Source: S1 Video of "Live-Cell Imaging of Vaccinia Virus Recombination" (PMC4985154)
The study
The authors film cultured monkey kidney cells (BSC-40) infected with engineered vaccinia viruses, a DNA virus that replicates in the cytoplasm, to follow viral DNA and to time when recombination rebuilds a fluorescent reporter gene.

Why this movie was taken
It is a single-virus control. The cells constantly make EGFP-cro, a green protein fused to a DNA-binding domain, which reports where accessible DNA is, cellular or viral. The one virus added carries the complete mCherry-cro (red, DNA-binding) coding sequence but no poxvirus promoter in front of it. Left panel: EGFP-cro (labelled GFPcro), inverted greyscale, so darker means brighter signal. Middle: mCherry, also inverted greyscale. Right: merge, green and red on black. Spinning-disc confocal, 40x objective, one image every 5 min up to 10 h post-infection; the printed clock (h:min) runs from 1:10 to 10:00. No scale bar is visible in the frames provided; the virus dose for this movie is not stated.

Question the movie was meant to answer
How does the distribution of the green DNA label change, if at all, over the infection, and is there any red signal, and if so when and where?

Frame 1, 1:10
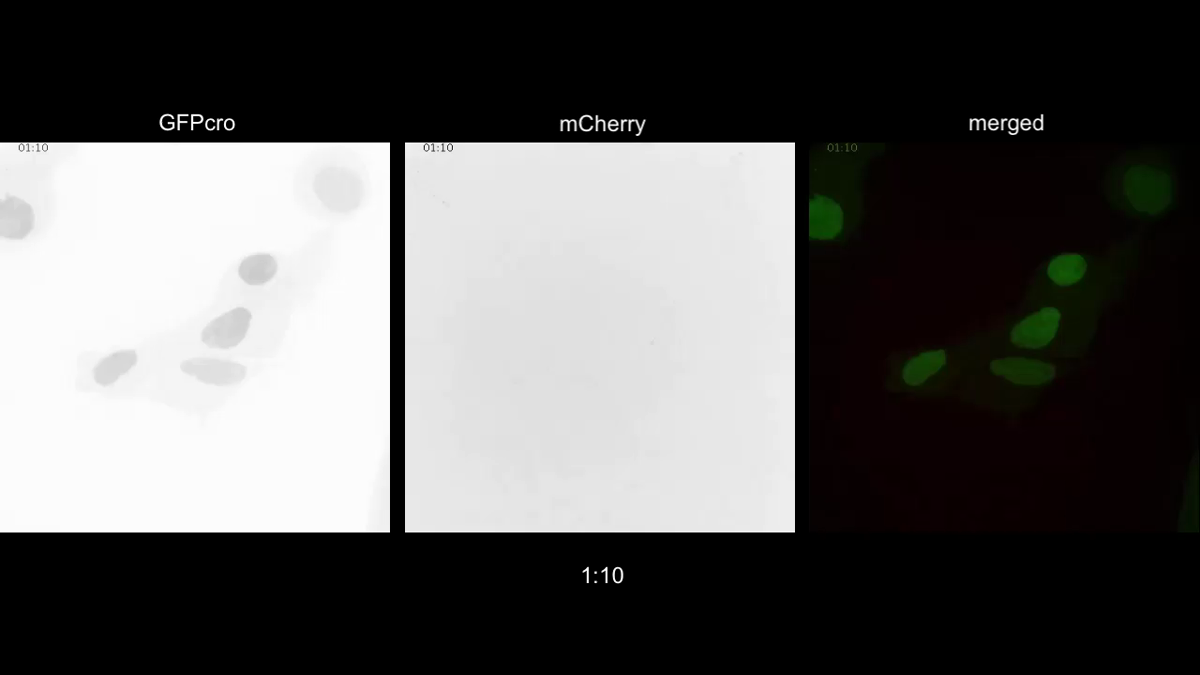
These BSC-40 cells carry their own DNA sensor: EGFP-cro binds accessible DNA and so has two possible targets, host chromatin in the nucleus and viral genomes in the cytoplasm. From other work, vaccinia cores enter the cytoplasm, transcribe early genes with packaged viral enzymes, then uncoat; the released genomes replicate in cytoplasmic factories, which should compete for EGFP-cro. The virus's mCherry-cro gene lacks a poxvirus promoter, and its cytoplasmic location keeps it away from the host's nuclear transcription machinery. Any mCherry would therefore most likely require viral transcription running in from elsewhere, which matters because the study uses this reporter to time recombination.

At 1:10 the cells look as they would before viral DNA replication. EGFP-cro is concentrated in smooth oval nuclei, four in a cluster and two in cells further away, with a diffuse cytoplasmic pool about a quarter as bright. Nuclear intensity differs between cells, probably through unequal expression. One faint cytoplasmic speck shows in the cell at the edge of view beyond the cluster. The mCherry channel has only a few very faint specks over that cell and the cluster, more likely autofluorescence than reporter this early. Incoming genomes may still be shut inside cores, or too few and small to detect, so this frame cannot tell which cells are infected.

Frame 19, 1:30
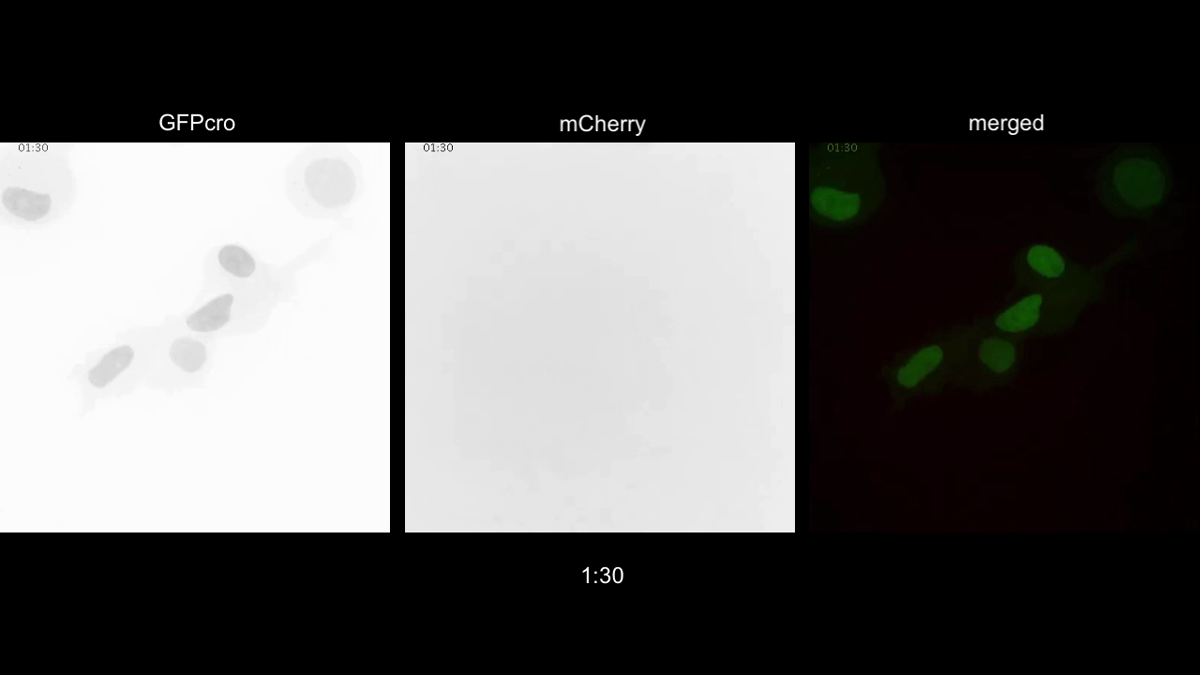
The cells are changing shape while their DNA label stays put. The cluster pulls in its spread margins: the broad cytoplasmic skirt beneath the lowest nucleus withdraws first, and the cytoplasm at the far end narrows into a thin tail, as when a cell edge retracts but stays attached at a point. The lowest nucleus stays elongated until 1:20, then is compact and nearly round by 1:25, so within one imaging interval it probably lost the cytoskeletal tension stretching it. The nucleus of the separate cell beyond the cluster becomes indented over the same period, suggesting it too is under changing mechanical load.

In other work, the early vaccinia protein F11 makes cells contract through RhoC and ROCK, independently of RhoA, but from about 2 h after infection [PMC5425256]. This retraction comes earlier, so ordinary migration, handling stress or an entry effect is at least as likely.

EGFP-cro remains mainly nuclear. The indented cell keeps one or two faint cytoplasmic specks that do not yet grow, and three barely visible ones lie beside the nucleus of the isolated cell by 1:30, so replication is not yet evident. The faint mCherry-channel specks of 1:10 are gone by 1:20 and no reporter has appeared.

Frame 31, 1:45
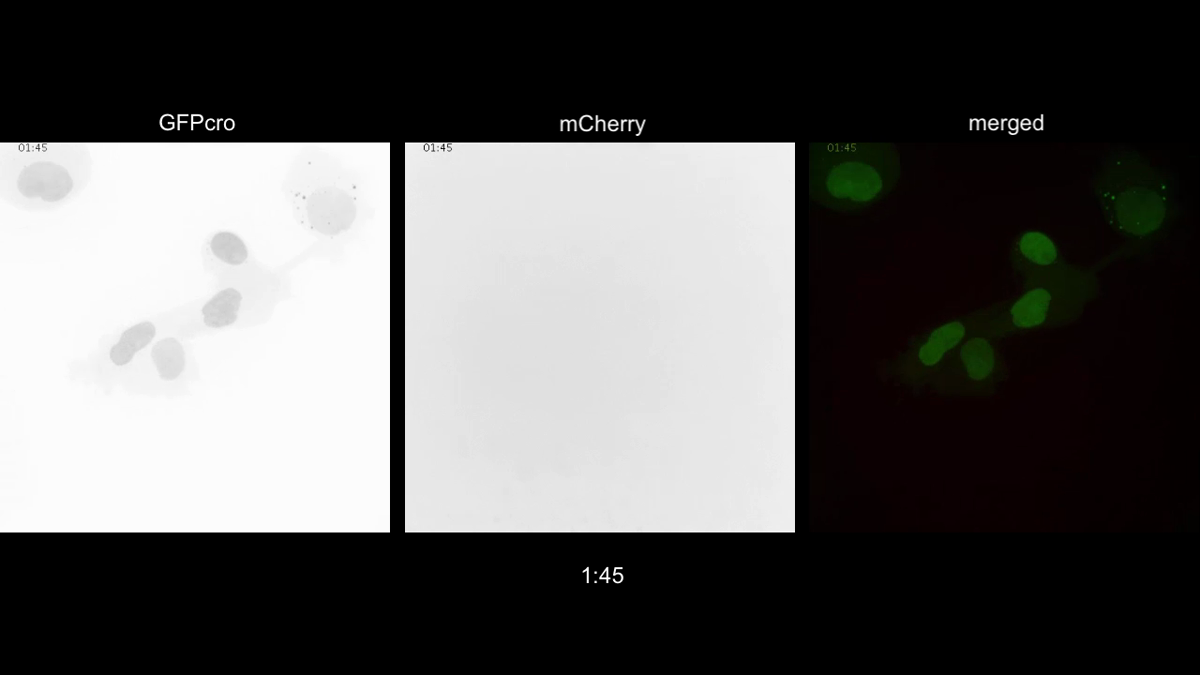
Viral DNA is probably becoming accessible in the cytoplasm of one cell, the isolated one beyond the cluster's thin tail. EGFP-cro marks only a few very faint specks beside its nucleus from 1:30 to 1:40, then about ten small, separate puncta around it by 1:45, several of them clearly brighter. This abrupt gain within one imaging interval fits several cores uncoating nearly together, perhaps with the first rounds of replication making each genome bright enough to see. In other work, each factory derives from a single infecting particle [PMC6964908]. The cell also spreads and its nucleus shifts, so movement into focus may contribute, and protein aggregates remain possible; growth of the puncta would favour replicating DNA.

The nucleus keeps its label, as expected if so little viral DNA captures only a small share of the sensor. The indented cell's pair of specks stays faint. In the cluster, only barely visible specks appear beside the uppermost nucleus by 1:45, nothing comparable to the isolated cell, suggesting unequal timing or dose between cells. mCherry remains undetectable.

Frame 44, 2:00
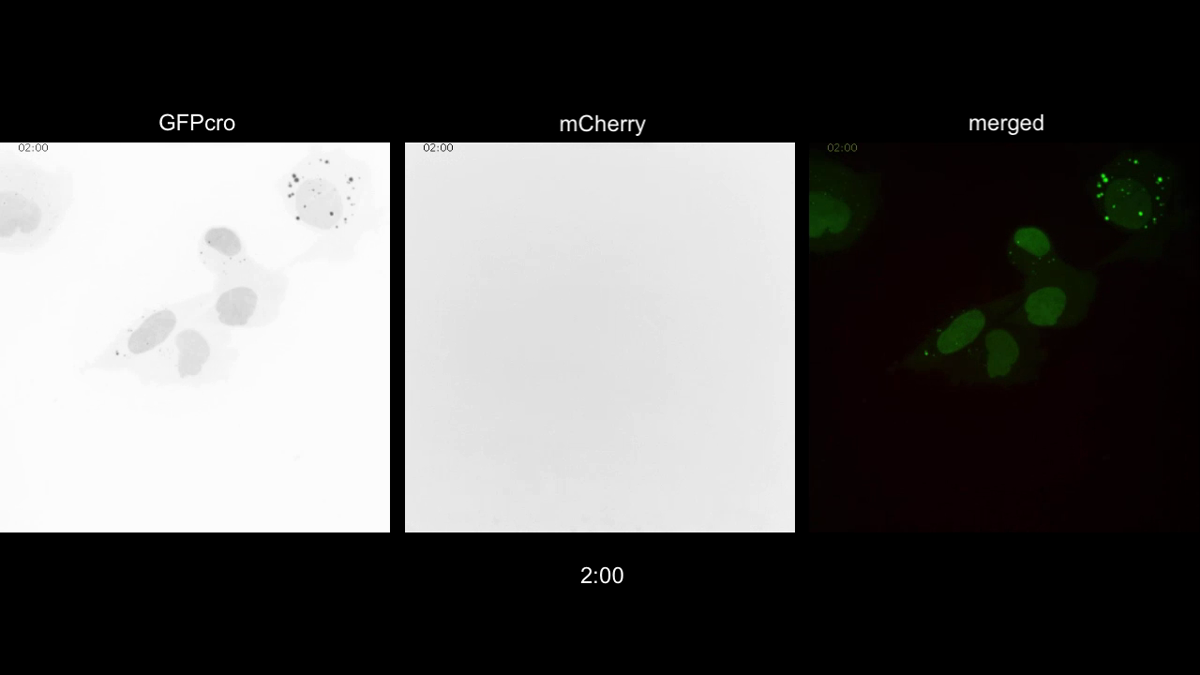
Viral DNA is now probably replicating in the isolated cell. Its EGFP-cro puncta persist and become larger and brighter at 1:50, 1:55 and 2:00. Growth at many separate sites favours expanding factories over a brief focus shift or inert aggregates, and suggests several genomes each founding their own site, although neighbouring genomes could also be merging. As viral DNA copies accumulate, each site can hold more sensor. The nucleus now looks faint beside them but keeps its label, so host chromatin has not been outcompeted.

The cluster is following later. Faint specks beside its uppermost nucleus are distinct by 1:55. The elongated nucleus gains neighbouring specks from 1:50, one clearly brighter by 2:00. The indented cell also shows faint cytoplasmic specks. This stagger probably reflects differences in entry time or viral dose. mCherry remains undetectable, so visible viral DNA is not yet accompanied by detectable expression of the promoterless gene.

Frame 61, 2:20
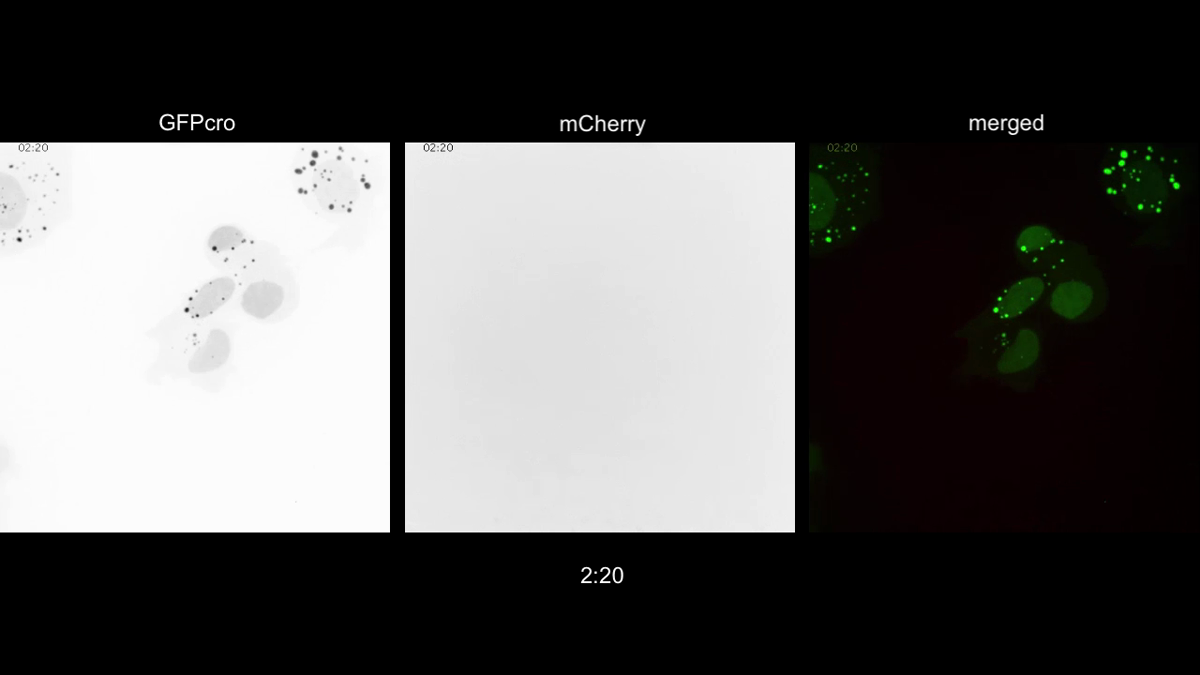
Viral replication is now probably under way in at least five of the six cells followed from the start, with each cell running on its own schedule. In the isolated cell, EGFP-cro puncta keep enlarging but stay mostly separate, as expected if many factories are still growing from individual genomes. Their sizes differ, perhaps because they started at different times or because some have fused.

The indented cell catches up fastest: its few faint specks become many puncta by 2:05–2:10 and brighten through 2:20, while its nucleus loses the deep notch. In the cluster, sites beside the uppermost and elongated nuclei brighten steadily, and specks near the lowest nucleus become distinct by 2:10–2:20. The fourth nucleus has no puncta clearly its own. Spots overlying nuclei are probably cytoplasmic sites above or below them.

The elongated cell's tail retracts as its nucleus moves toward its neighbours, consistent with continued contraction or migration. Nuclei retain EGFP-cro, and mCherry remains undetectable despite this DNA accumulation.

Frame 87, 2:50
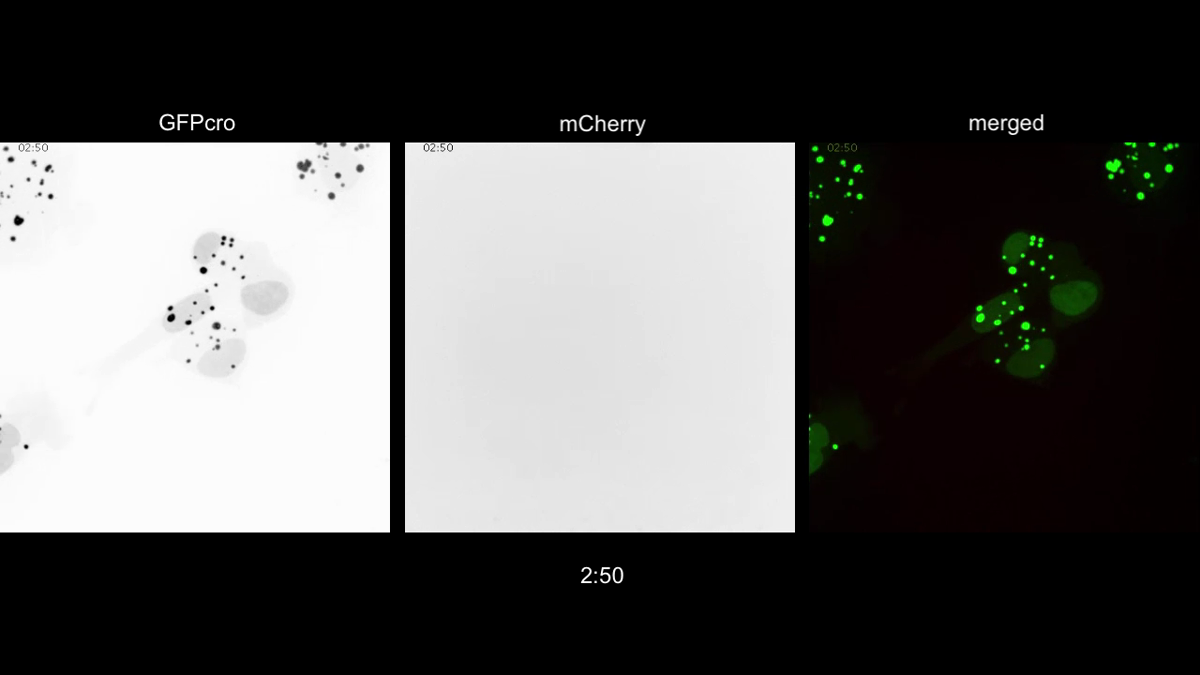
Viral replication is now shifting the balance of EGFP-cro toward cytoplasmic DNA. In the cluster, sites around the uppermost, elongated and lowest nuclei enlarge and brighten through 2:50. The lowest cell changes most, its faint specks at 2:20 becoming strong foci by 2:45 as its margin withdraws. The elongated nucleus meanwhile grows paler, whereas the fourth nucleus, still without clear sites of its own, stays well labelled. That contrast suggests accumulating viral genomes are beginning to draw down the free sensor, though a focus change could contribute.

In the formerly indented cell, neighbouring sites at one margin become a lobed mass by 2:35 and a larger, more compact body by 2:50, probably factories colliding and fusing. Other work suggests fusion brings different genomes together, a step toward recombination, yet many sites remain separate.

The elongated cell now has a long, thin process, consistent with continued infection-driven motility or ordinary migration. Another cell entering view has a bright site by 2:45. mCherry remains undetectable.

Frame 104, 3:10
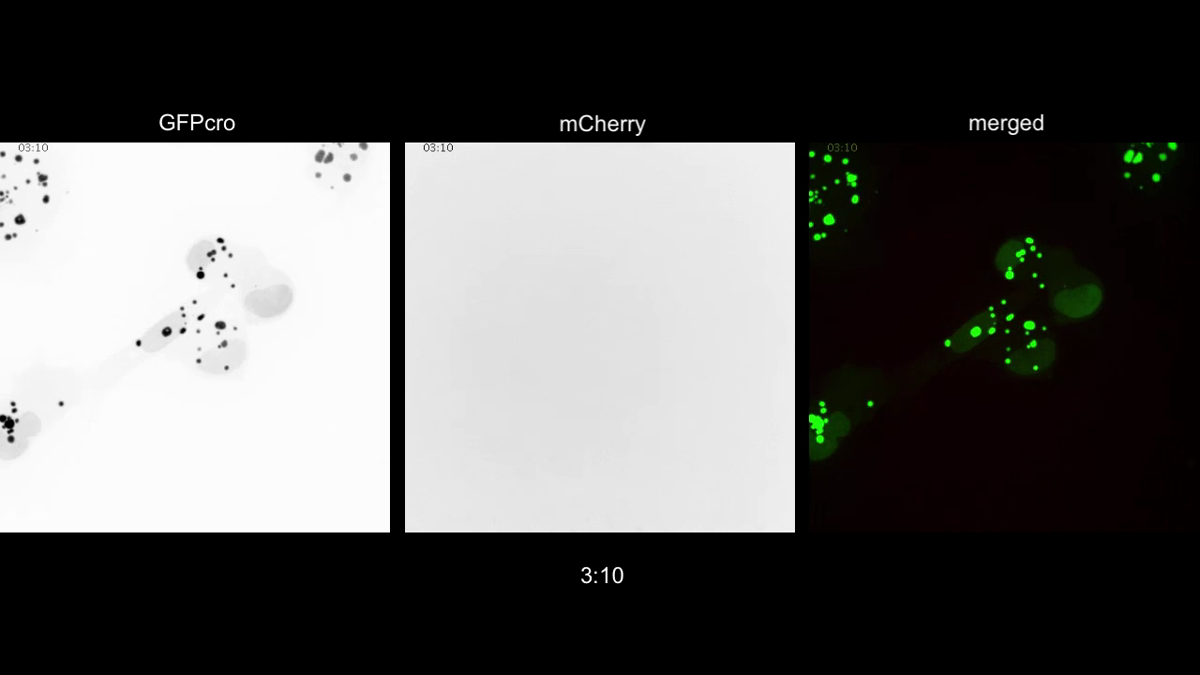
Two infected cells are now reaching toward each other, and their viral factories move with them unequally. The elongated cell's process thickens and extends as its nucleus narrows and slides into it. Its largest factory lags: it lies over the leading third of the nucleus at 2:50 but over the middle by 3:10, while a smaller one stays with the leading edge and lies just ahead by 3:05–3:10. Different cytoskeletal links or flows probably act on each. The cell that entered view spreads a broad lamella by 3:00–3:05, and the two margins meet or overlap by 3:10. One of its factories shifts toward that front, while the rest crowd beside the nucleus, mostly having come into view with the cell.

In the uppermost cell, small sites converge and line up by 3:05 and look fewer by 3:10, which suggests some fused, though overlap could look the same.

Nuclei with many sites nearby keep paling, by about a tenth to a fifth, while the fourth nucleus loses only about 5%. That favours viral DNA drawing sensor from chromatin over field-wide bleaching. Two very faint specks lie beside that nucleus from about 2:55, and one persists. The isolated cell's factories, the oldest, have begun to pale by 3:05–3:10. mCherry remains undetectable.

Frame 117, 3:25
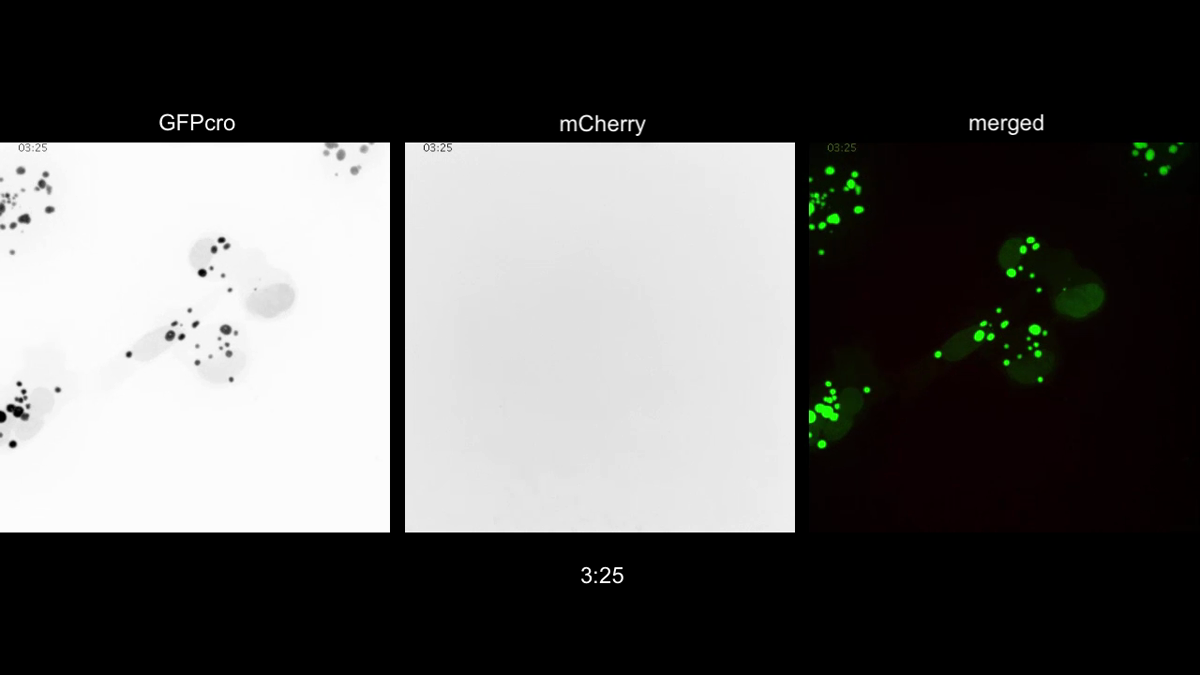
The elongated cell shows that its nucleus and factories are not a fixed unit. Its nucleus slides on toward the entering cell with one small factory at its front, while the largest factory stays almost in place and ends up at the trailing end by 3:25, beside other sites. The contact is also changing: the entering cell's front factory moves back toward its body, and the bridge between the cells fades, perhaps through retraction.

In the uppermost cell, two close central sites become one elongated body by 3:15 and look like a single site by 3:25, consistent with fusion. Yet a small site touching its largest factory separates by 3:25, so contact alone does not guarantee fusion.

The faint speck beside the fourth nucleus brightens at every step, about threefold in contrast between 3:10 and 3:25, so that cell probably now has replicating viral DNA. A fainter companion is visible nearby. By 3:20 the main speck is about as bright as the isolated cell's puncta were at 1:45, roughly 1.5 h earlier.

The isolated cell's factories keep paling while the fourth nucleus changes little, so paling starts in the oldest infection. mCherry remains undetectable.

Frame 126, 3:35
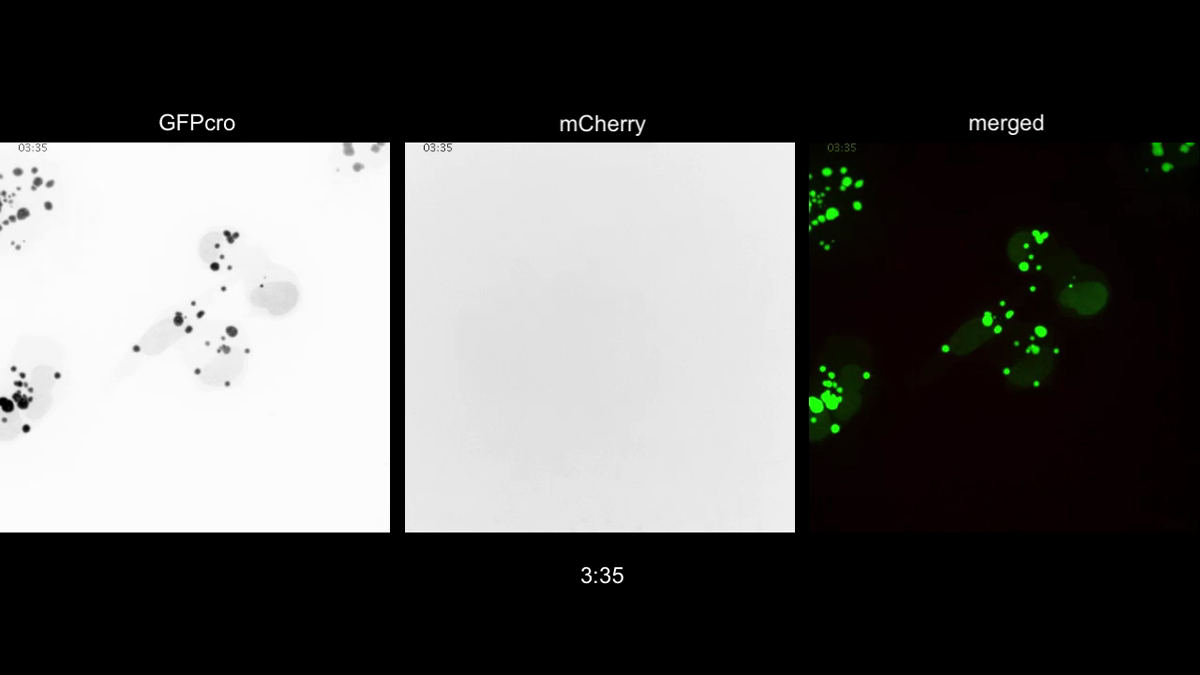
The last of the original six cells is accumulating viral DNA steadily: the main speck beside the fourth nucleus moves with it and gains about 2.5-fold in contrast between 3:25 and 3:35, continuing a rise over several frames that a passing focus change would not easily give. Its fainter companion brightens too, and no others appear, so perhaps only two genomes founded sites there.

Elsewhere, factories are gathering. In the uppermost cell, separate sites draw together by 3:30 and form a lobed clump by 3:35. Small sites in the lowest cell likewise converge, and in the elongated cell a small factory comes up against the largest. Their outlines mostly remain distinct, so this is contact, probably brought about by cytoplasmic flow or motors, rather than proven fusion. The entering cell's crowded factories form a larger mass, partly because more of it comes into view. That mass lies among about three rounded nuclei, so this is probably a multinucleate cell or tightly packed neighbours sharing one outline.

The elongated cell's advance has reversed, with its front factory and nucleus drawing back slightly toward the cluster. mCherry remains undetectable, even where factories touch.

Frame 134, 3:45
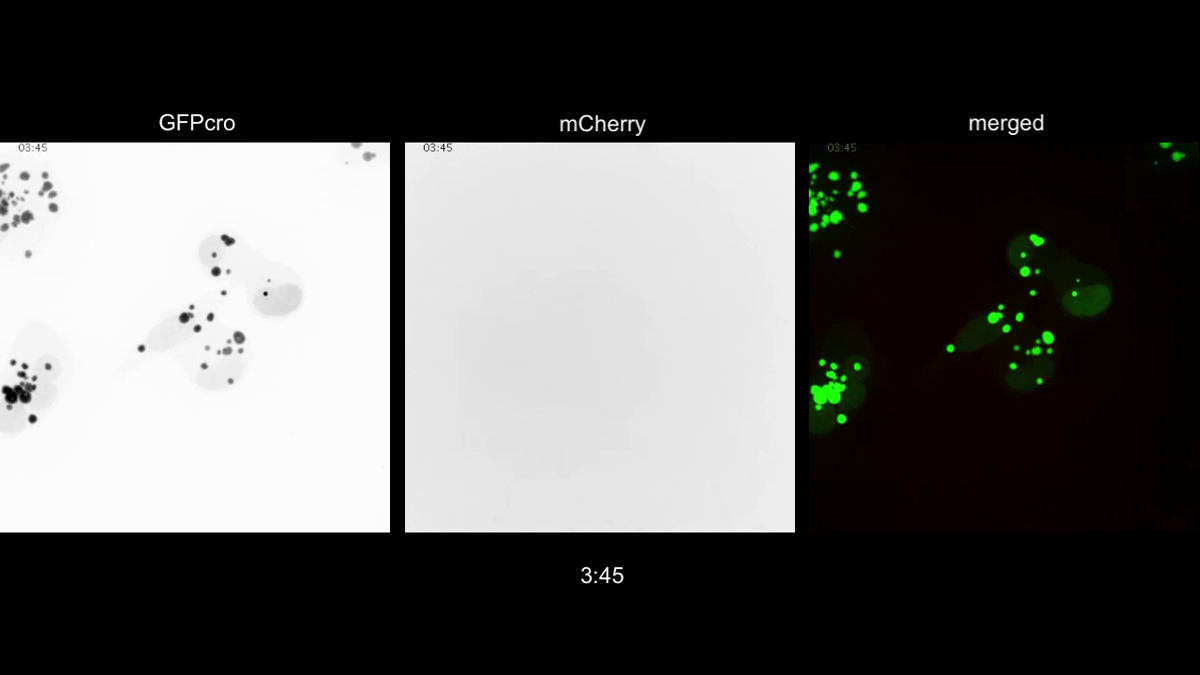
Factories in the uppermost cell are probably moving from contact to fusion. Its lobed clump becomes more compact by 3:40 and has about two lobes left by 3:45, while a small site closes on the largest factory, touches it at 3:40, and leaves a single round body at 3:45. Such rounding fits soft, coalescing DNA compartments, though overlap in depth remains possible. In the elongated cell, the small neighbours of the largest factory shift around it without clearly merging, so contact has no fixed outcome. The entering cell's two largest masses also pack together.

The fourth cell's main viral site grows brighter, reaching the top of the display range by 3:45, and its companion roughly triples in contrast. Both support late-starting replication, while its nucleus stays well labelled.

mCherry remains undetectable in cells: a lone pinpoint at 3:40 lies away from the labelled cells and is gone by 3:45. Factory contact or fusion is therefore not yet accompanied by detectable reporter expression.

